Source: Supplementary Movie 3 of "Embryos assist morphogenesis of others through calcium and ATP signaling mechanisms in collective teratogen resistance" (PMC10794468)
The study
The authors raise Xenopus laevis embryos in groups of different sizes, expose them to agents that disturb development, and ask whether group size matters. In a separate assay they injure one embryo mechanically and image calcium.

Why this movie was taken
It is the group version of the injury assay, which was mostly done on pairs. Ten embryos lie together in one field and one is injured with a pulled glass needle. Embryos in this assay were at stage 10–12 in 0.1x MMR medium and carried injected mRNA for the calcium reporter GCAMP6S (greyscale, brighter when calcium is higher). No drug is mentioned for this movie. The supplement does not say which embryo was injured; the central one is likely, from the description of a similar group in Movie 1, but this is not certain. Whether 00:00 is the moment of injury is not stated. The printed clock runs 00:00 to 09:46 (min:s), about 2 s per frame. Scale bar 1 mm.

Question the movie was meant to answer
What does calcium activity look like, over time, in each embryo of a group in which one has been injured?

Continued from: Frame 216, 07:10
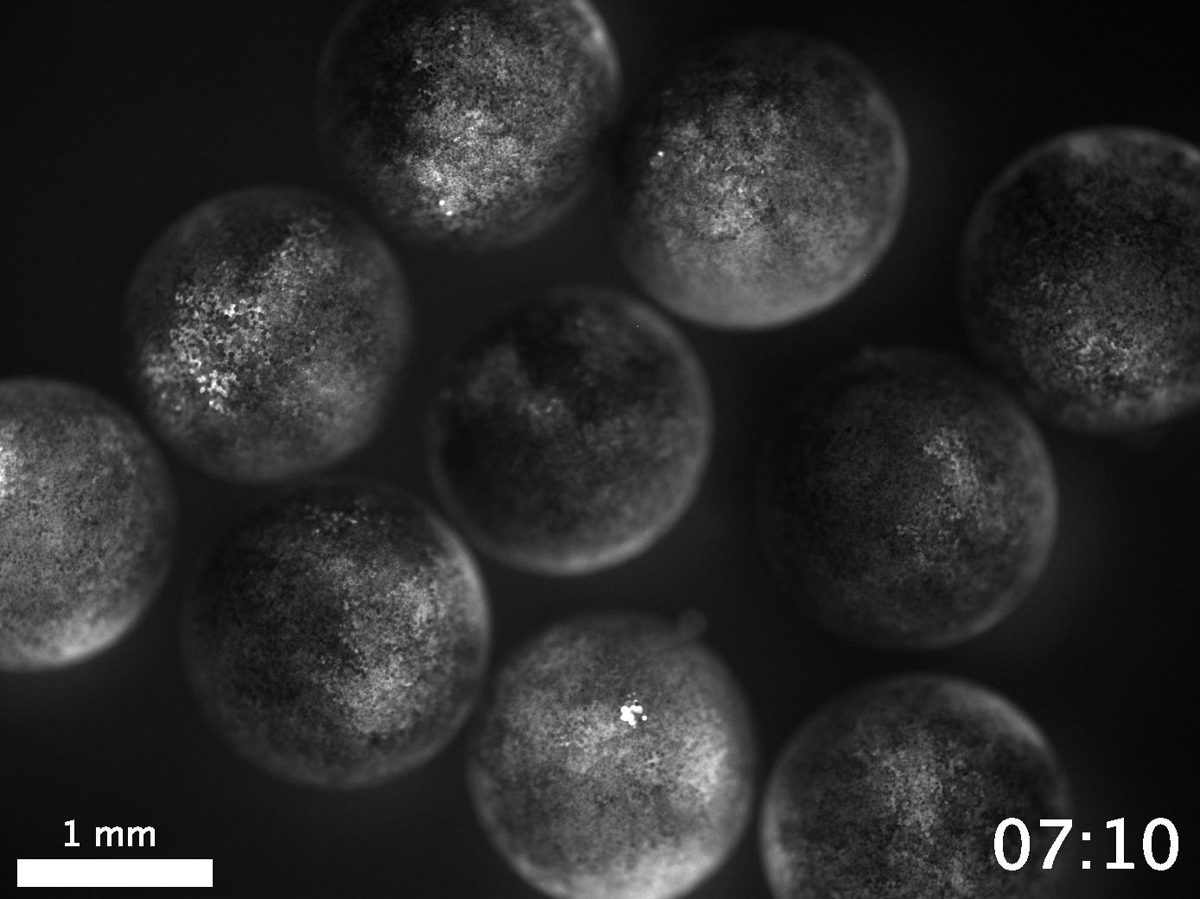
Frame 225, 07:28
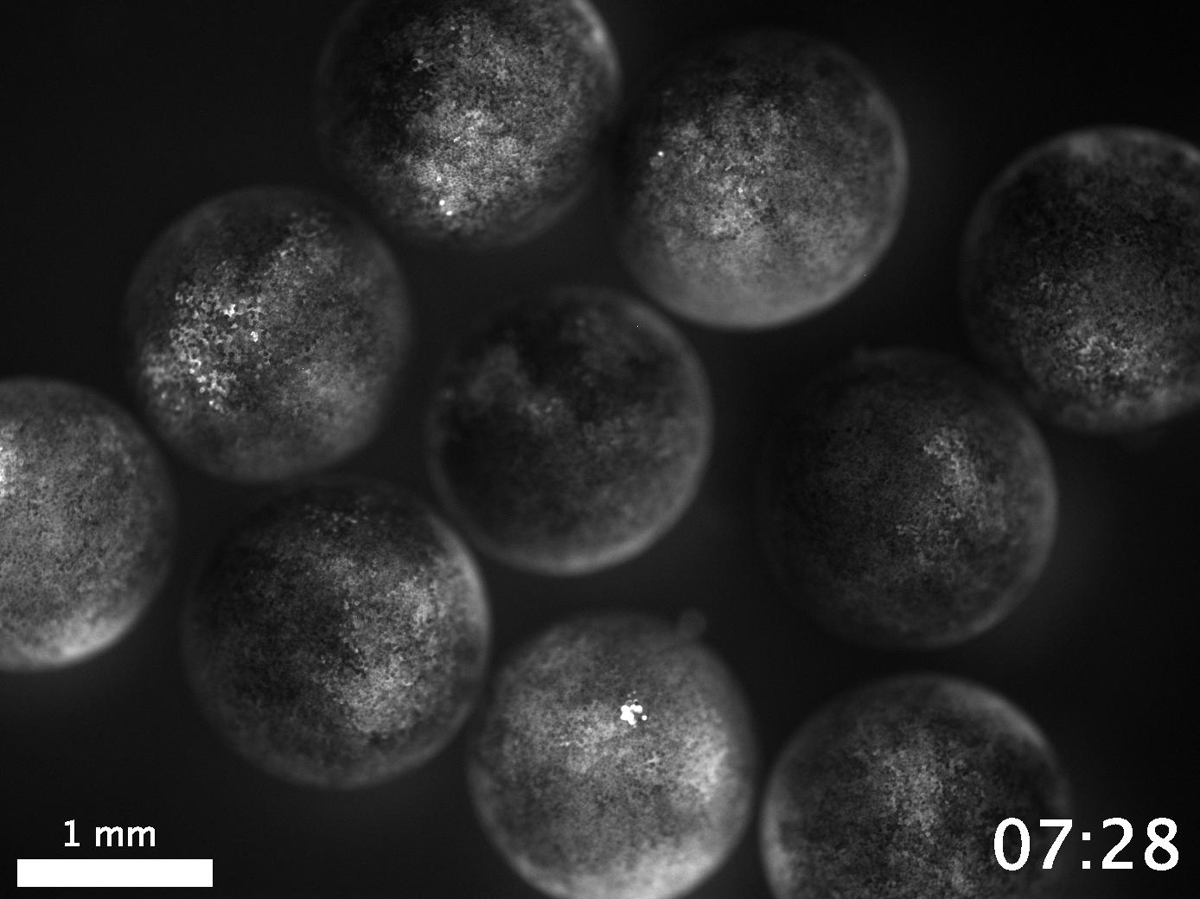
Calcium is still draining slowly from the ectoderm of the upper-left gastrula, the only neighbour with many active cells left. Over these 18 s the small group at the lower, outer end of its band loses its brightest points, while a few cells farther up the band remain about as bright. Individual cells therefore probably differ in how fast they pump calcium back into stores or out across the membrane. One isolated cell near the middle of this embryo does the opposite and brightens from about 07:18 until it is among the brightest there. Cells beside it do not follow, so this looks like spontaneous release in a single cell rather than continuing relay.

The central embryo stays near its resting level, with only its few faint cells still fading. The compact cluster in the embryo below persists without recruiting neighbours, and the right embryo remains silent, its pale streak unchanged.

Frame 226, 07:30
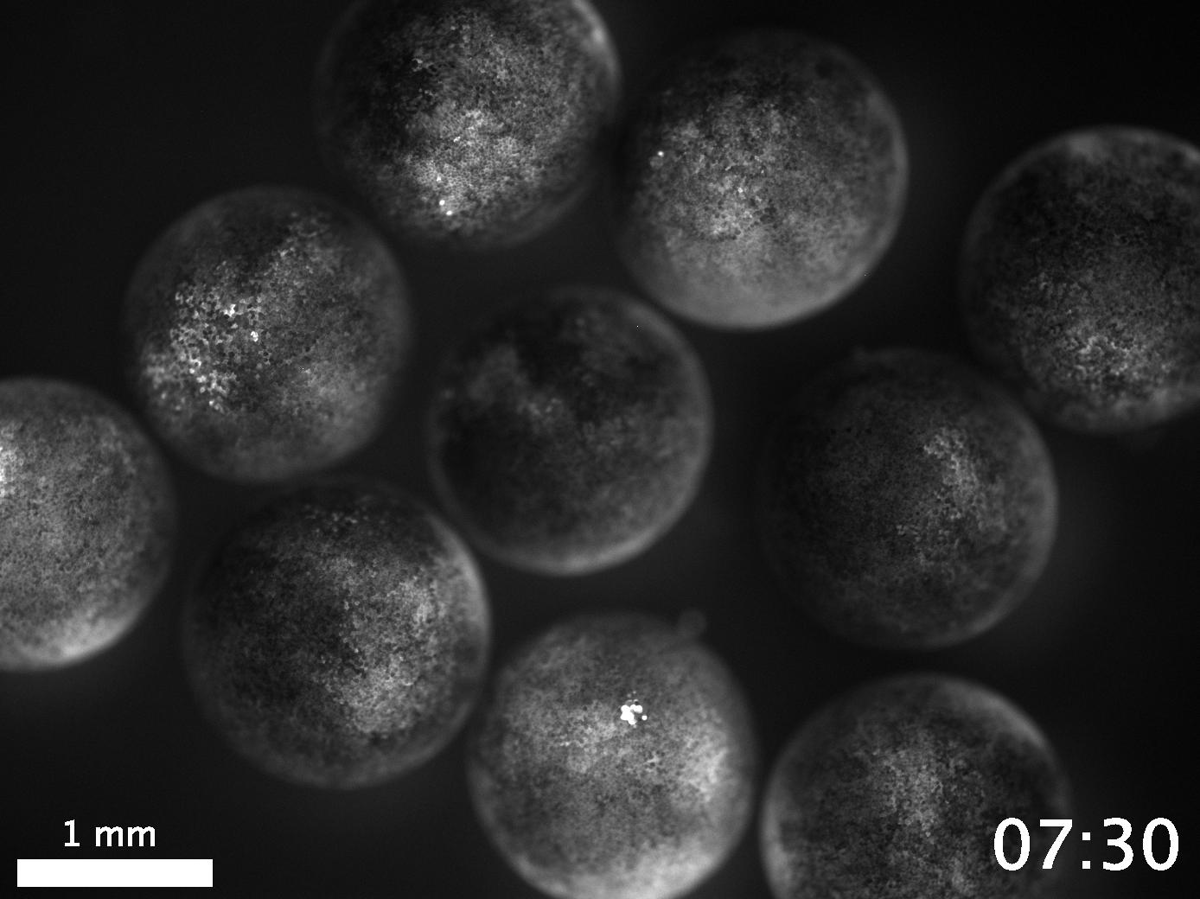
The calcium state of the group does not visibly change over these 2 s. The remaining bright cells in the upper-left gastrula and the cluster in the embryo below keep their pattern, with no newly active cells beside them. So short an interval cannot reveal clearance that takes tens of seconds, and it only argues against an abrupt new release.

The right embryo also stays silent. The same cells make up its pale streak at nearly the same brightness, and its flank facing the central embryo stays dim, as does the visible adjoining side of the central embryo. This still fits uneven GCAMP6S inheritance or pigment better than signalling, but it cannot tell whether the silent flank received no stimulus, failed to respond, or holds too little reporter to show a response.

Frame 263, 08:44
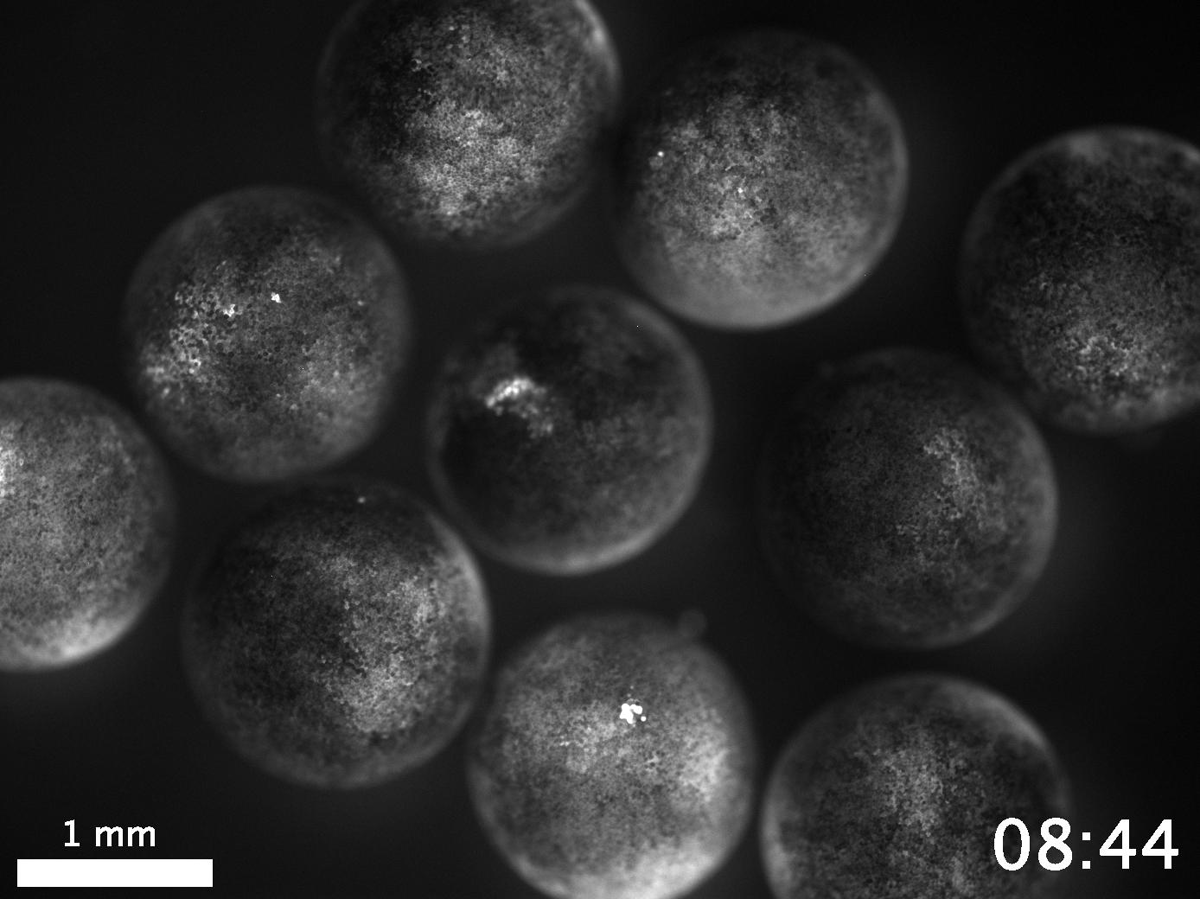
The presumed injured embryo, after about two minutes near rest, releases calcium again. A few cells along the original band brighten by about 08:30, and by 08:44 cells beside them have joined in an arc roughly 0.35 mm long, its brightest part toward the upper-left neighbour. This spread, at roughly 10–15 µm/s, is too fast for passive diffusion of calcium and suggests renewed regenerative release from refilled stores, perhaps with fresh entry at strained or reopened membranes. My suggestion at 06:32 that entry or release had stopped was premature: the tissue was quiet but still excitable.

The neighbours do not visibly answer, though only seconds have passed. The upper-left gastrula keeps clearing calcium from its scattered cells. One isolated cell there flashes from about 08:28, together with the first central cells; like the similar flash at 07:18–08:10 in a different cell, it excites no neighbours and is probably spontaneous. The top embryo loses its last bright points near the rim. The cluster in the embryo below persists, and the right embryo stays silent.

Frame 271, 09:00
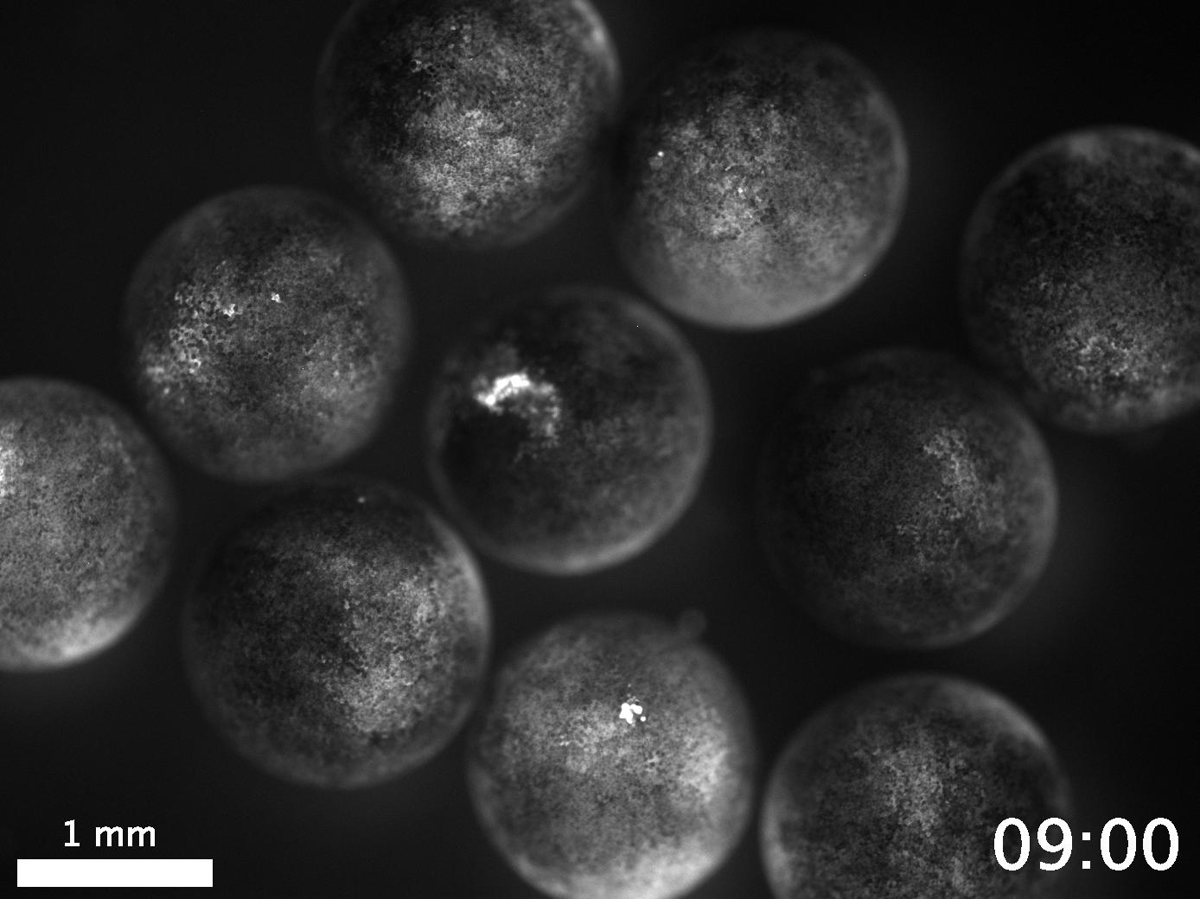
The presumed injured embryo keeps raising calcium in the reactivated cells and adds new ones, but more slowly than in the first seconds. Along the arc, cells brighten until its upper part saturates the reporter. By 08:50 a cell group at the end toward the upper-left neighbour lights up, and the arm curving inward fills in more gradually. The arc lengthens from roughly 0.35 to nearly 0.5 mm, and its leading end advances at only about 4 µm/s, against roughly 30 µm/s in the first wave. Continued local release or entry with weak relay would explain this. A refractory tissue is less likely: in other Xenopus gastrulae a second wound after about 2 min raised calcium only modestly, but several minutes later the response was full again (PMC10918254). The dark ectoderm below the arc again stays dim.

No neighbour visibly answers, although the lower-left gastrula had begun responding by about 00:16 in the first round. This smaller release may send out too little ligand, or the neighbours' receptors may still be desensitized. In the upper-left gastrula the isolated bright cell fades, which supports a brief spontaneous event.

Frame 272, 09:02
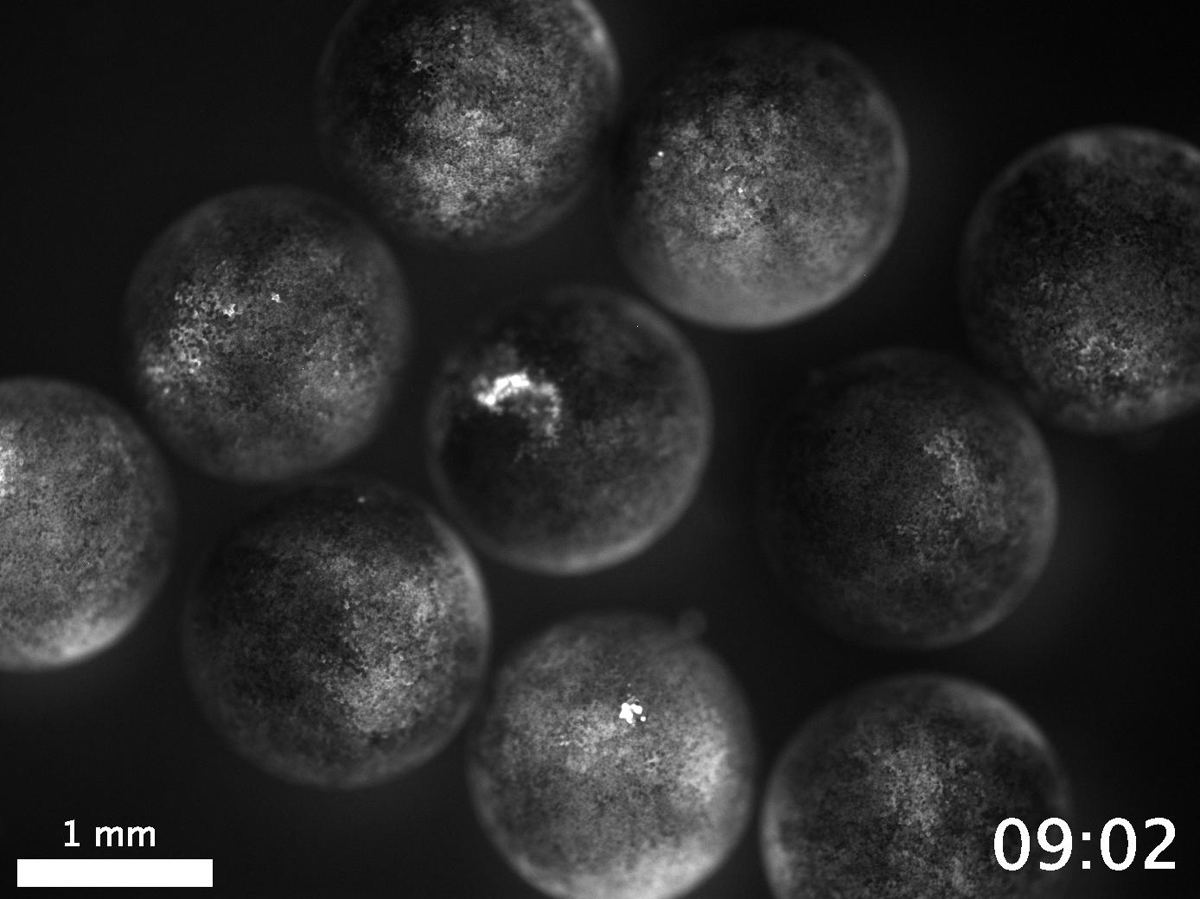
The calcium state of the group does not visibly change over these 2 s. In the presumed injured embryo, the reactivated cells keep calcium high along the whole arc, with the upper part still saturating GCAMP6S, and the ectoderm beyond its margins stays at its previous level. A front as fast as the first wave would have advanced about 60 µm, so none is running here. The slow advance of about 4 µm/s seen just before would cover less than 10 µm, too little to tell from a halt.

The facing flanks of the neighbours stay quiet, including those of the top and right embryos. By now the second release is a little over 30 s old, long enough for both the lower-left and the upper-left gastrula to have begun responding after the movie's start, so the absence of an answer is becoming more informative. It does not yet separate a weaker signal from desensitized receptors.

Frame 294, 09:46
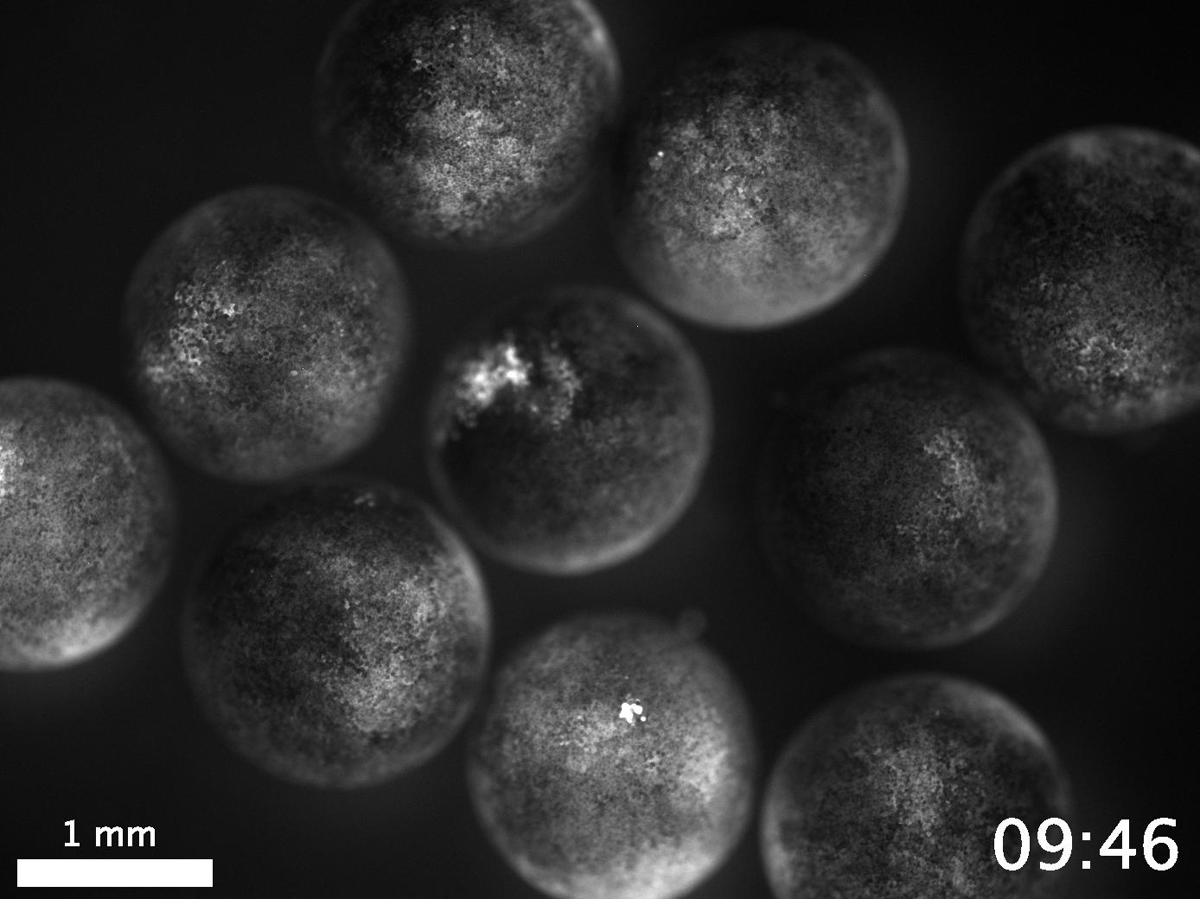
The presumed injured embryo turns its second calcium release into a slow outward pulse: cells beyond the arc switch on while those along its inner edge recover. The arc advances about 0.1–0.15 mm toward the upper-left neighbour and upper rim in 44 s, or roughly 3 µm/s, and its inward-curving arm drifts outward more weakly as it fades. By 09:46 the saturated band has broken into a bright lobe and a separate, dimmer arm. Relay therefore continues slowly, probably through a weaker IP3 or ATP signal or partly recovered stores.

No neighbour answers with a patch or wave. In the upper-left gastrula a few scattered single cells on the facing side brighten weakly from about 09:08 to 09:40, which could be a faint response or background flashing; elsewhere in that embryo activity fades. More than a minute has passed since the release began, longer than all five responders needed after the movie's start. Weaker ligand release is the likelier explanation, as could be a first response caused partly by the needle. Lasting desensitization is less likely, since gastrula ectoderm in other work contracts afresh to cell lysate given every 10 min (PMC12516192), though contraction is not calcium. The cluster below persists.

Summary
The ectoderm of each gastrula is an excitable sheet. Cells hold calcium low, release it when stimulated and recruit neighbours, probably through IP3 and gap junctions or released ATP. The central embryo, presumed injured, already has a bright band at 00:00 and sends a wave outward at about 30 µm/s by 00:08. Without shared junctions, five neighbours then raise calcium in turn: lower-left (about 00:15), upper-left (00:20), the one below (00:30–00:34), top (00:42) and upper-right (00:46–00:52). Most light first on the side toward the centre, so a signal probably crosses the medium. Within embryos, activity then mostly spreads or fills in at a few µm/s. From about 01:30 one end of the central band rises again, peaking near 02:50, and the lower-left and upper-left embryos renew their responses over the following minutes, the upper-left with a full second pulse (about 02:20–06:30). Recovery is staggered and does not follow recruitment order. The central embryo is near rest by 06:32 and releases calcium once more from about 08:30, with at most a few scattered upper-left cells brightening in answer.

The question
The movie answers it partly. It shows the time course clearly. Calcium rises first in the central embryo (00:00–00:08), then in five of nine others within the first minute, mostly as patches on part of the surface (01:26). These decline over minutes (04:34, 07:28), with little left by 09:46. The right embryo stays silent despite being close, as do the three outermost. It does not show which embryo was injured, when, or what carries the signal. The companion recording of one injured embryo shows a wound that stays a bright compact spot for over 19 min; here only the cluster in the embryo below persists like that, while the central band fades. The first wave still starts in the central embryo. There is no uninjured control group, so needle movement, flow or spontaneous activity could contribute. Uneven reporter expression may also hide responses, and only one face of each embryo is visible.

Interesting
The upper-left embryo fires twice, and both times activity begins on the facing side and moves away while cells behind dim (00:20–02:22, then 02:22–06:32). The second pulse follows the central re-rise by under a minute, so it may answer a second signal, or its cells may re-fire on their own. I am confident of the two pulses, not of the mechanism. In a companion movie added ATP alone elicits such a patch. Gap-junction blockers could be compared with apyrase, which degrades extracellular ATP.

The last central release (08:30–09:46) draws no patch or wave from the neighbours within a minute, though all five had joined within the first minute of the movie. Lasting desensitization is not the best explanation, since the upper-left embryo had already responded twice, minutes apart; the release was perhaps too small. Repeated injuries at set intervals, or ATP puffs onto embryos that have already responded, would test this.

The compact cluster in the embryo below shrinks early (00:20–00:50), flares from its own position (03:44–04:34), recruits nearby cells, then shrinks back yet persists. It may be damaged or extruding cells that excite their neighbours, or even an injury site. The local origin is fairly sure; damage is a guess. A membrane-impermeant dye and a co-injected calcium-insensitive marker would test it.

